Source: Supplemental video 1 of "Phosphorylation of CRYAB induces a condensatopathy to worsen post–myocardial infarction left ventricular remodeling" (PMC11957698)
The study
The authors study CRYAB, a chaperone protein abundant in heart muscle cells, and ask how it and its mutants behave in living cells and in diseased hearts. One tool is the optoDroplet assay: a protein region is fused to mCherry and to Cry2, a light-sensitive Arabidopsis protein, and blue light is used to test for phase separation.

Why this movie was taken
It is one of two control movies for this assay. It most likely shows mCherry-Cry2 with no added protein region; the other control carries the N-terminal part of FUS. The file does not say which, so this is unsure. The cells are live HEK293A, about 24 h after transfection, at 37°C on a confocal microscope (40× oil objective). Red is the mCherry-tagged construct (561 nm); a 488 nm laser at 10% power activates Cry2. Single panel. The paper analyses 0 to 300 s of light, but no clock is printed and the frame interval is not given. Scale bar 20 µm.

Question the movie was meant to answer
How is the red construct distributed in the cells, and does this change during blue-light exposure?

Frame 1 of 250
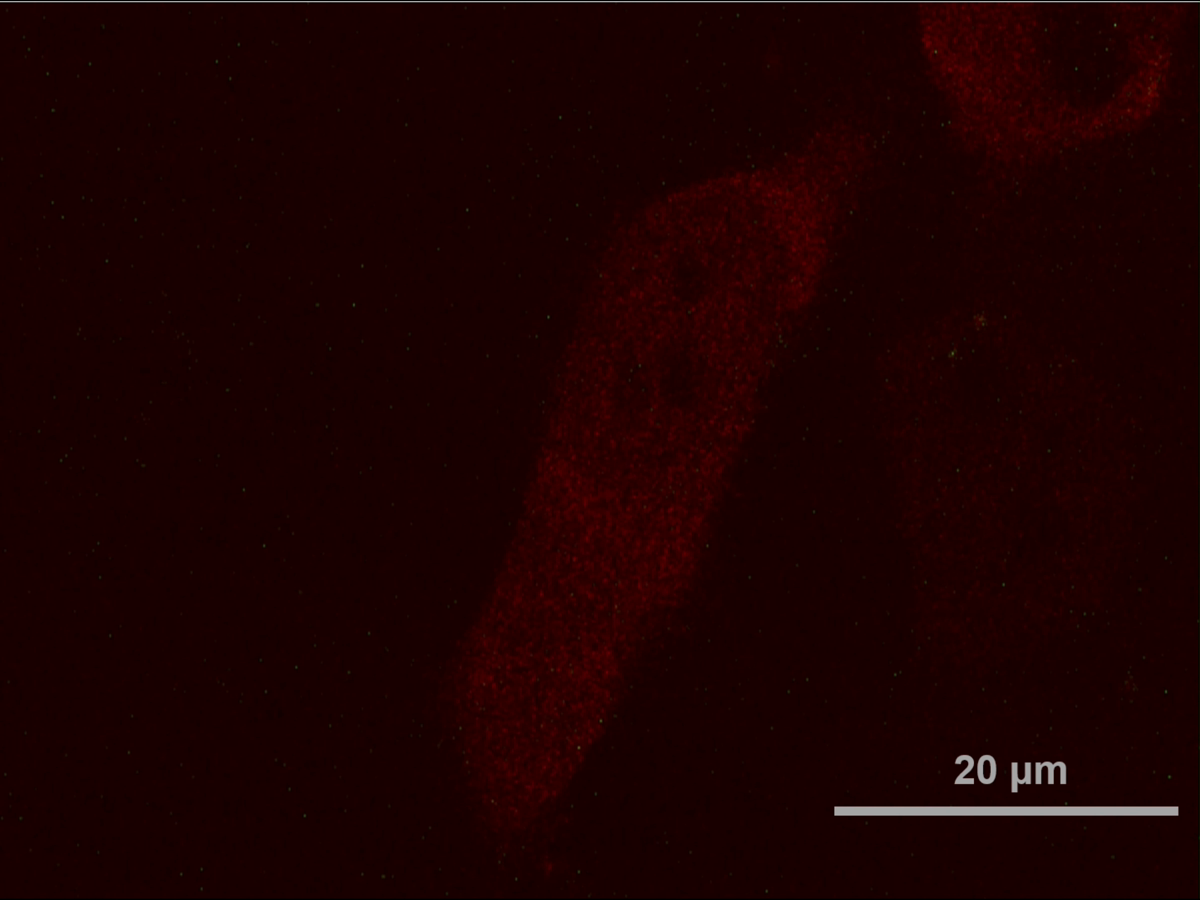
These transiently transfected HEK293A cells are making a light-responsive fusion protein. Its mCherry reports where the protein is, and its Cry2 binds a flavin that absorbs blue light. In other work, excited Cry2 changes shape and self-associates, then relaxes over minutes in the dark. Cry2 alone usually clusters weakly at modest concentrations, whereas a fused, self-interacting disordered region such as FUS-N lets these small oligomers condense into droplets. The experiment therefore asks whether blue light alone gathers this construct, probably mCherry-Cry2 without a partner, into condensates. Concentration matters, because assembly generally needs a threshold level.

At the start, the protein appears dispersed. The elongated central cell carries mCherry throughout its cytoplasm and, a little more weakly, across its nucleus in the upper half, where darker patches are likely nucleoli that exclude it. I see no distinct droplets; the fine grain fits detector noise at low signal. The neighbour at the upper edge expresses slightly more. Its cytoplasm surrounds a dark area only about 5 µm wide that holds almost no construct, which fits a fluid-filled vacuole better than a nucleus, since the central nucleus is larger and nearly as bright as its cytoplasm. The cell to the right barely expresses the protein, as expected from uneven plasmid uptake. The few specks near that dim cell are not clearly construct. Whether 488 nm light has already begun acting cannot be told from this frame.

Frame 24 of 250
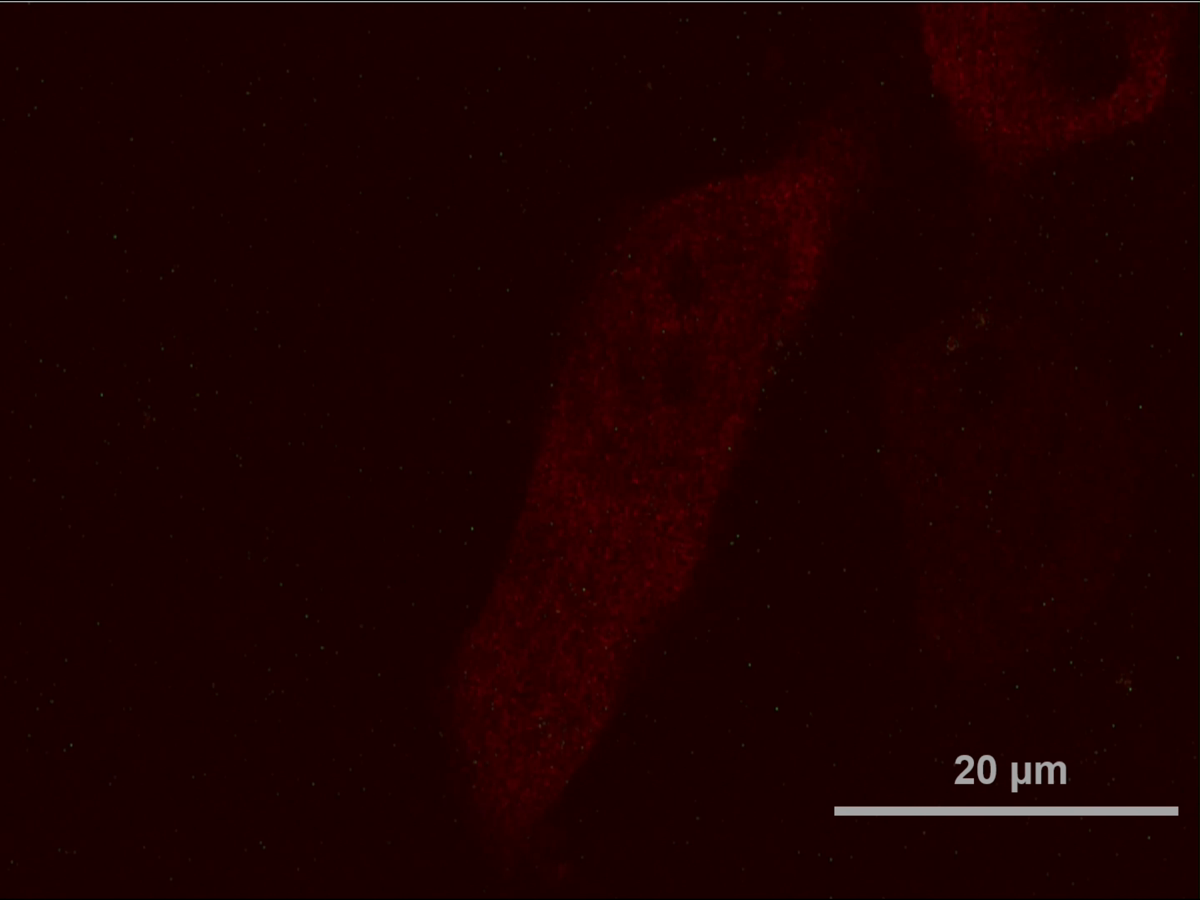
The construct stays dispersed, and no condensates form in any of the three cells over this interval. In the central cell, mCherry still fills the cytoplasm and more weakly the nucleus. The nucleolus-like patches still exclude it, and the fine grain never settles into spots that persist and grow. If blue light is already on, any Cry2 oligomers are probably too small or short-lived to resolve, as expected without a partner that drives condensation. Strong optoDroplet constructs often cluster within tens of seconds in other work, but without a frame interval this lag cannot be judged.

The nuclear border beside the cytoplasm at the cell's upper end is a little easier to see in some frames, but this is within frame-to-frame variation and is not convincing export. The specks by the dim neighbour recur at nearly the same place, so they are probably real granules, perhaps autofluorescent vesicles. They were present from the start, so they are not light-induced droplets.

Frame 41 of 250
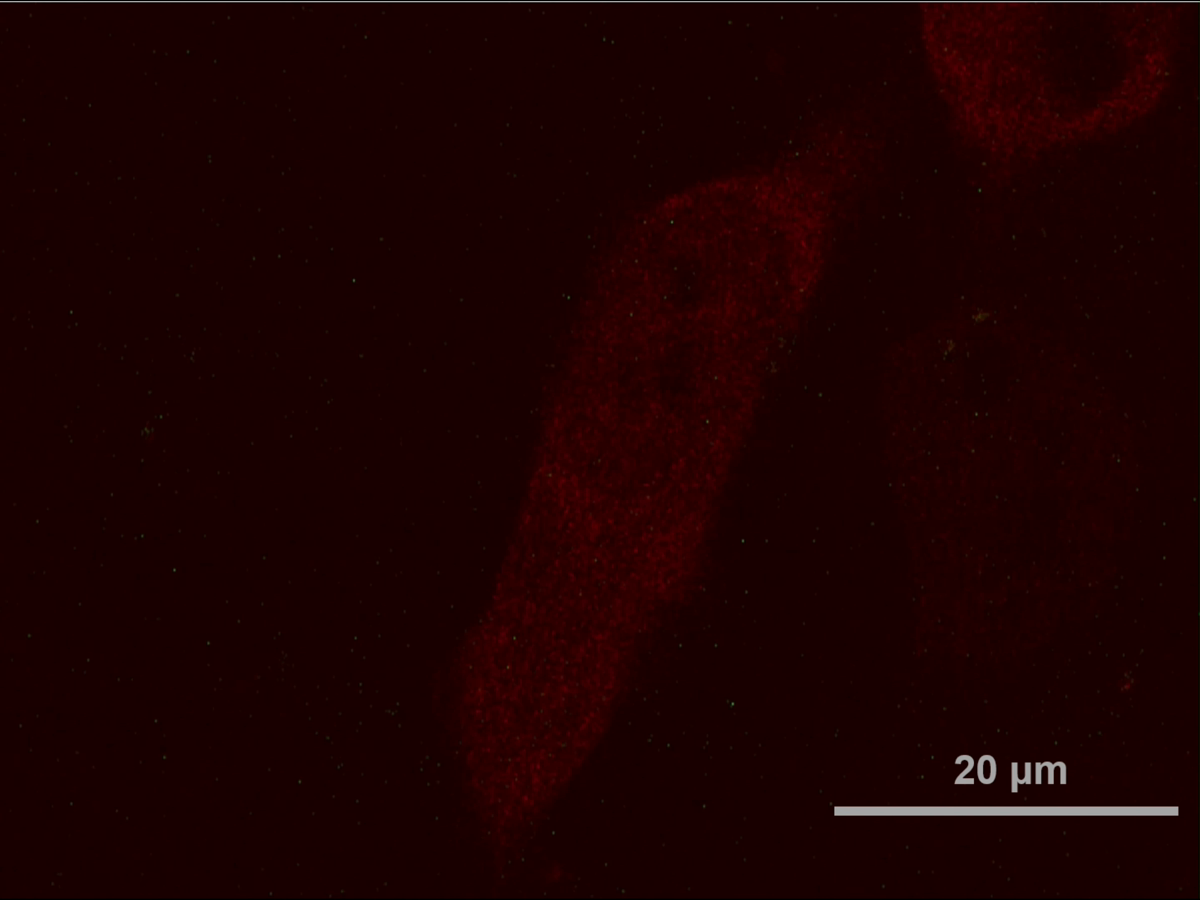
The construct remains dispersed, and no condensates appear in any of the three cells. In the central cell, the fine mCherry grain rearranges from frame to frame without seeding spots that persist or grow, so the soluble pool is not being visibly drawn down. Oligomers too small to resolve are still possible.

The central cell's nucleus is now easier to place: its lower border shows where the weaker nuclear signal, about four fifths of the cytoplasmic level, meets brighter cytoplasm, and the nucleolus-like patches stay put inside it. This contrast probably reflects size. mCherry joined to the commonly used Cry2 fragment would be roughly 80–85 kDa, above the 40–60 kDa often quoted for easy passive passage, yet proteins of this size can still cross nuclear pores slowly [PMC9437005]. The border looks clearer in some frames than others, but the nuclear and cytoplasmic levels themselves are steady, so this is noise at low signal and not redistribution.

The granules by the dim neighbour keep their places and emit beyond the mCherry channel, which favours autofluorescent vesicles over Cry2 clusters.

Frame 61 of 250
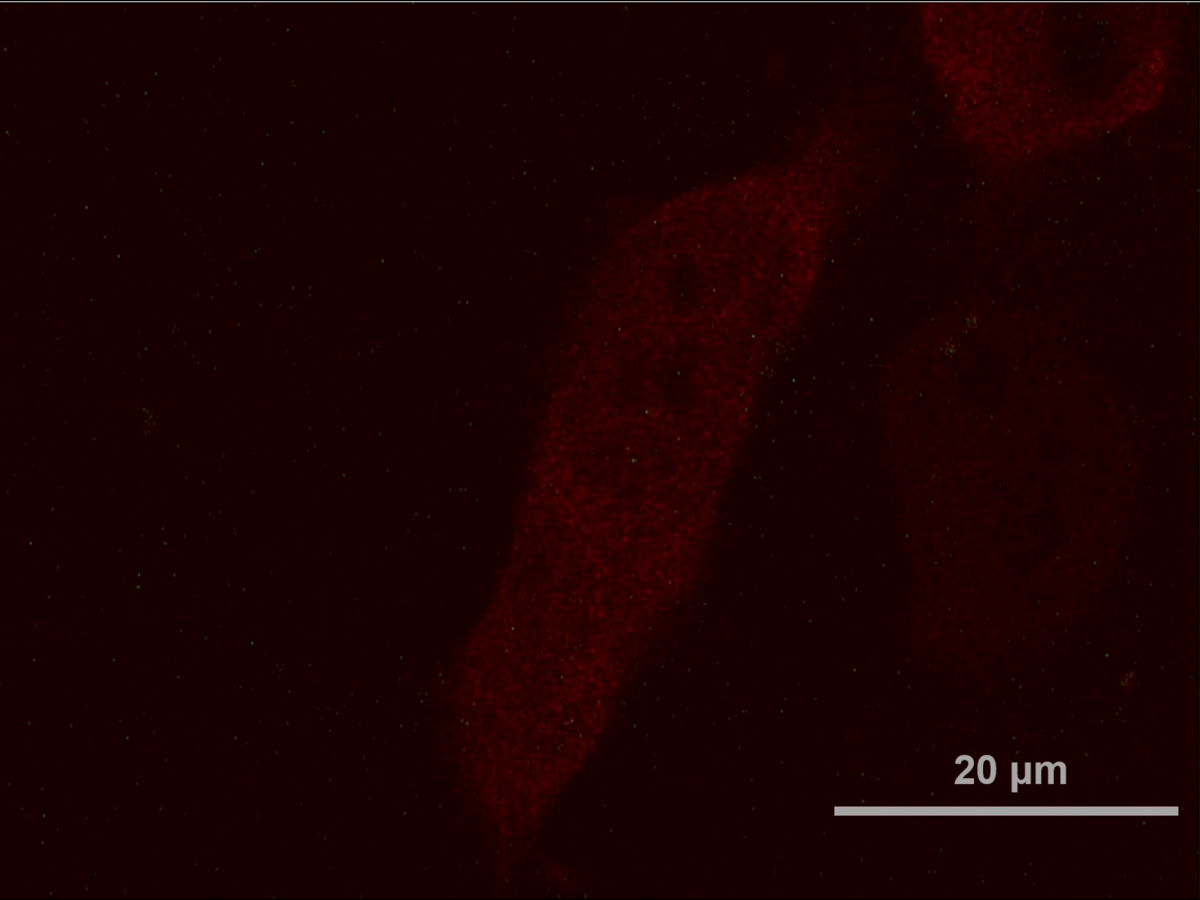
The construct still does not condense. In all three cells mCherry stays dispersed, and no spot in the central cell persists and grows. The brightest specks over this cell late in the interval lie outside the mCherry channel and also occur over empty background, so they do not indicate Cry2 clusters.

The nucleus keeps holding less construct than the cytoplasm. Its border is hard to follow in the last image, but the nuclear and cytoplasmic levels have not changed, and over the whole interval the border and the nucleolus-like patches are as distinct as before. The blurring is therefore noise at low signal, not nuclear import. Besides the patch near the upper end and the pair lower down, a smaller dark spot lies near the nucleus's lower border and may be another nucleolus.

The patches' persistence supports their being nucleoli, whose dense RNA and protein probably leave little room for the construct. The dim neighbour's granules remain near their earlier positions, with no sign of growth.

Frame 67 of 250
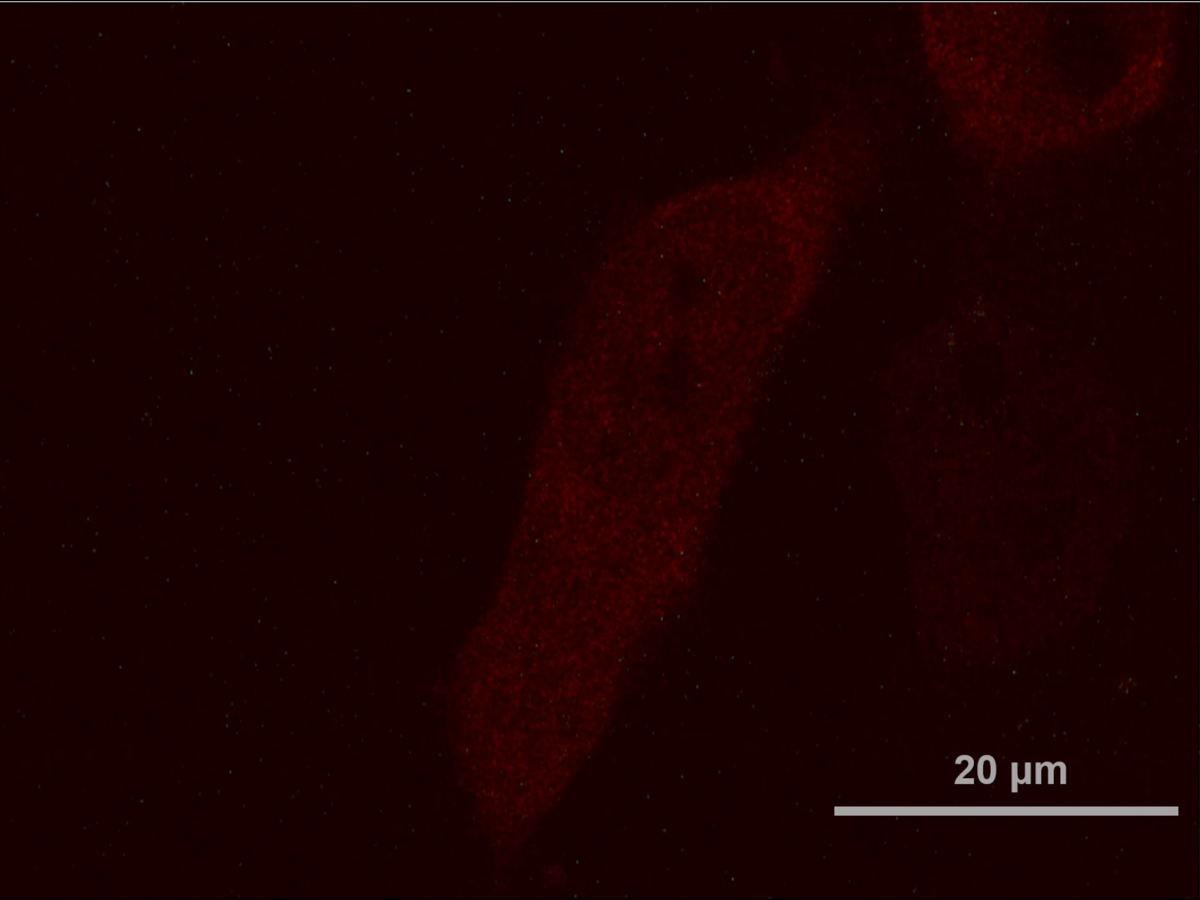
The construct is still dispersed, with no condensates in any of the three cells. This short stretch holds only two newly acquired images, and the few brighter points in the central cell's cytoplasm do not carry over from one to the next and grow, so there is still no sign of visible Cry2 assembly.

The nuclear border looks clearer in the second image than in the first, with brighter cytoplasm around the nucleus's upper end and right side. The nuclear and cytoplasmic mCherry levels match those seen earlier, so this is chance variation at low signal and not export from the nucleus. The construct's partial nuclear exclusion is a stable feature.

The cytoplasm has not lost measurable mCherry, so neither bleaching nor recruitment from the soluble pool is evident. At the dim neighbour, the granule at the cell's upper tip is becoming faint, while the one beside its round dark area and the one below the cell stay in place. A vesicle moving out of the optical section would look like this.

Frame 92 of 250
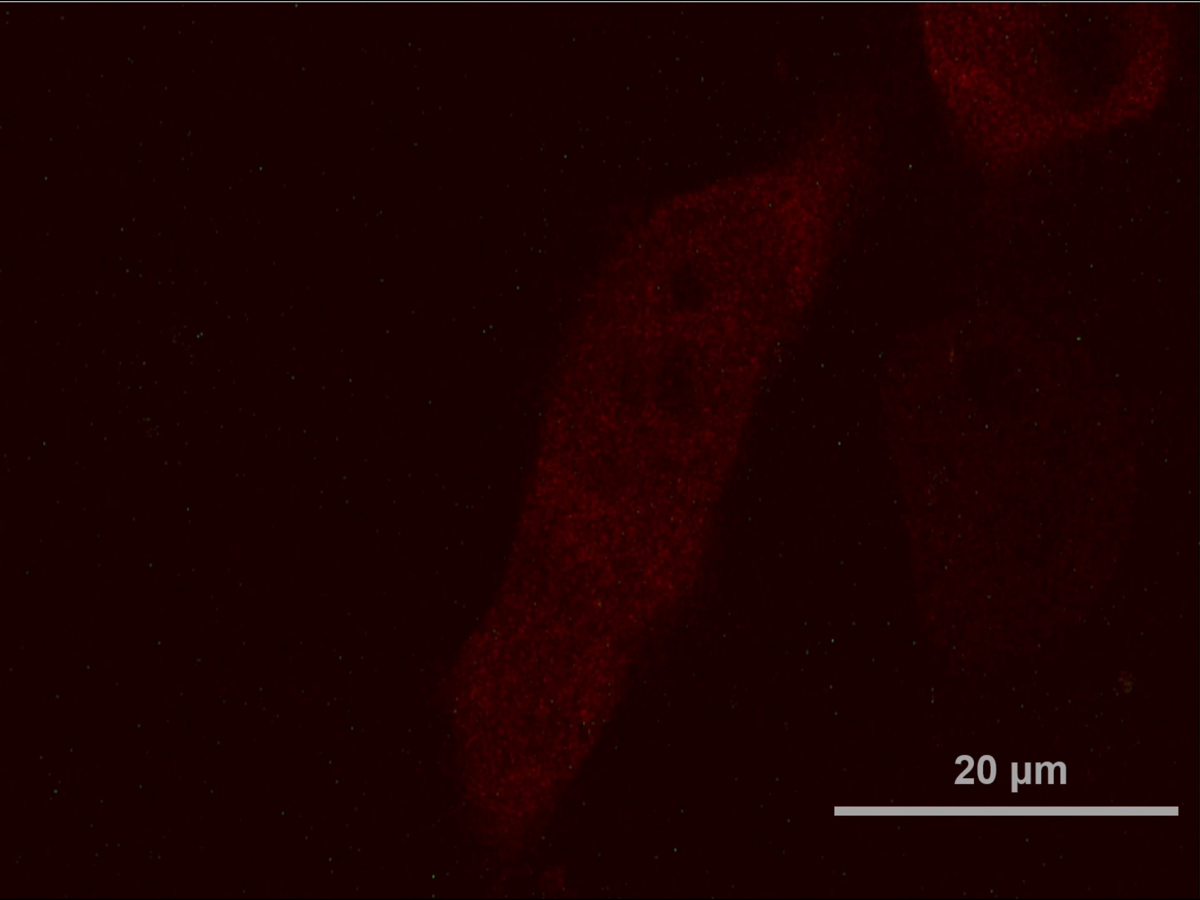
The construct still forms no visible condensates, and its mCherry remains spread through all three cells. A few points near the central cell's upper end hold their places briefly late in the interval, but the surrounding noise is unchanged too, so this is one acquired image shown repeatedly rather than stable Cry2 clusters. The points are gone by the end.

The central cell's nuclear border varies in clarity between images while the nuclear and cytoplasmic levels stay level, so construct is not visibly crossing it. The nucleolus-like patches still exclude the protein. The cell itself is moving slightly: its upper left shoulder has begun to draw in over the nucleus, by a few tenths of a micrometre since the start. Such slow edge movement is ordinary in attached cells and needs no response to light.

At the dim neighbour, the granule at the upper tip disappears and the one next to it stays, so a vesicle has probably left the optical section. Diffuse mCherry does not fall. Any light-driven Cry2 association therefore remains below what this imaging resolves.

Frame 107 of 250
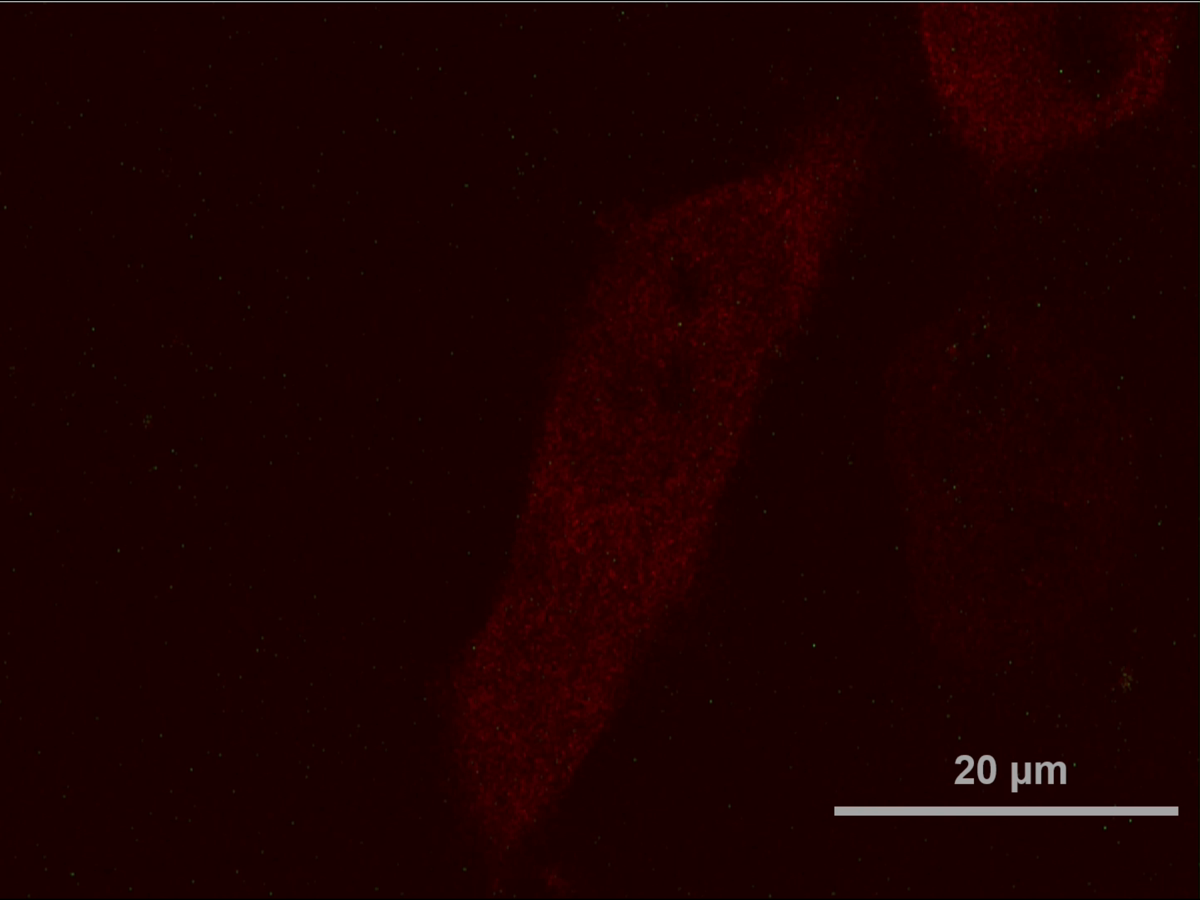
The construct remains soluble across this interval. No point of mCherry in the three cells persists through successive distinct images and grows, and the images with identical specks again are repeated exposures, so spots fixed within them are not evidence of stable Cry2 clusters.

The central cell's nucleus is traceable, with a rim of brighter cytoplasm curving under its lower end and around its upper end, while its nucleolus-like patches stay in place. The nuclear level neither rises nor falls, which supports stable partial exclusion rather than light-driven transport. Cytoplasm below the nucleus looks coarser and faintly streaked. The same streaks recur in independent images, so they are probably organelles that exclude the protein, with noise added on top. They lack the compact, rounded foci expected of droplets.

The cells show no loss of diffuse mCherry, so any Cry2 oligomers probably remain small or short-lived. In the dim neighbour, a small dark spot shows on the side away from its nucleolus-like patches in the last images, perhaps a vesicle crossing the optical section.

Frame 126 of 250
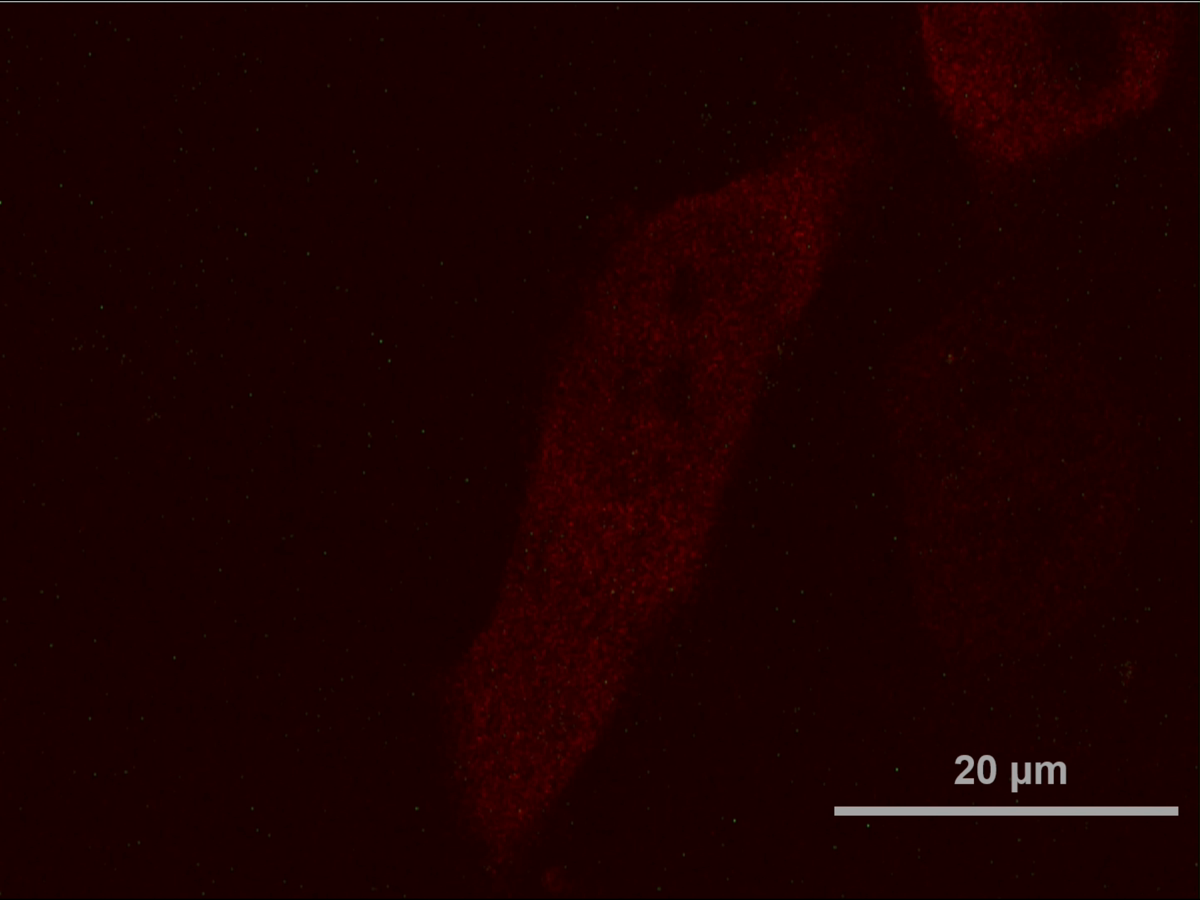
The construct stays soluble halfway through the movie, with no mCherry focus persisting and growing in any cell. The faint streaks in the central cell's cytoplasm never round up into foci, so protein-excluding organelles explain them better than early Cry2 clustering.

The central nucleus contains one nucleolus-like patch toward its upper end and a close pair lower down, above a curved border with brighter cytoplasm. Several nucleoli per nucleus would be normal for HEK293 cells. They blur and sharpen from image to image without a lasting change in mCherry level, as expected from noise at low signal, so dense nucleolar material keeps excluding the construct.

The slow events are mechanical. The central nucleus and its nucleoli have slid about half a micrometre toward the cell's tapering tail since the start, and the tail's thin tip now reaches about 1 µm further. At the dim neighbour, the lower granule, stationary until now, moves by about 0.7 µm toward the cell body's upper end. This fits a vesicle being carried or dragged, though its track is not seen. Diffuse mCherry shows no depletion.

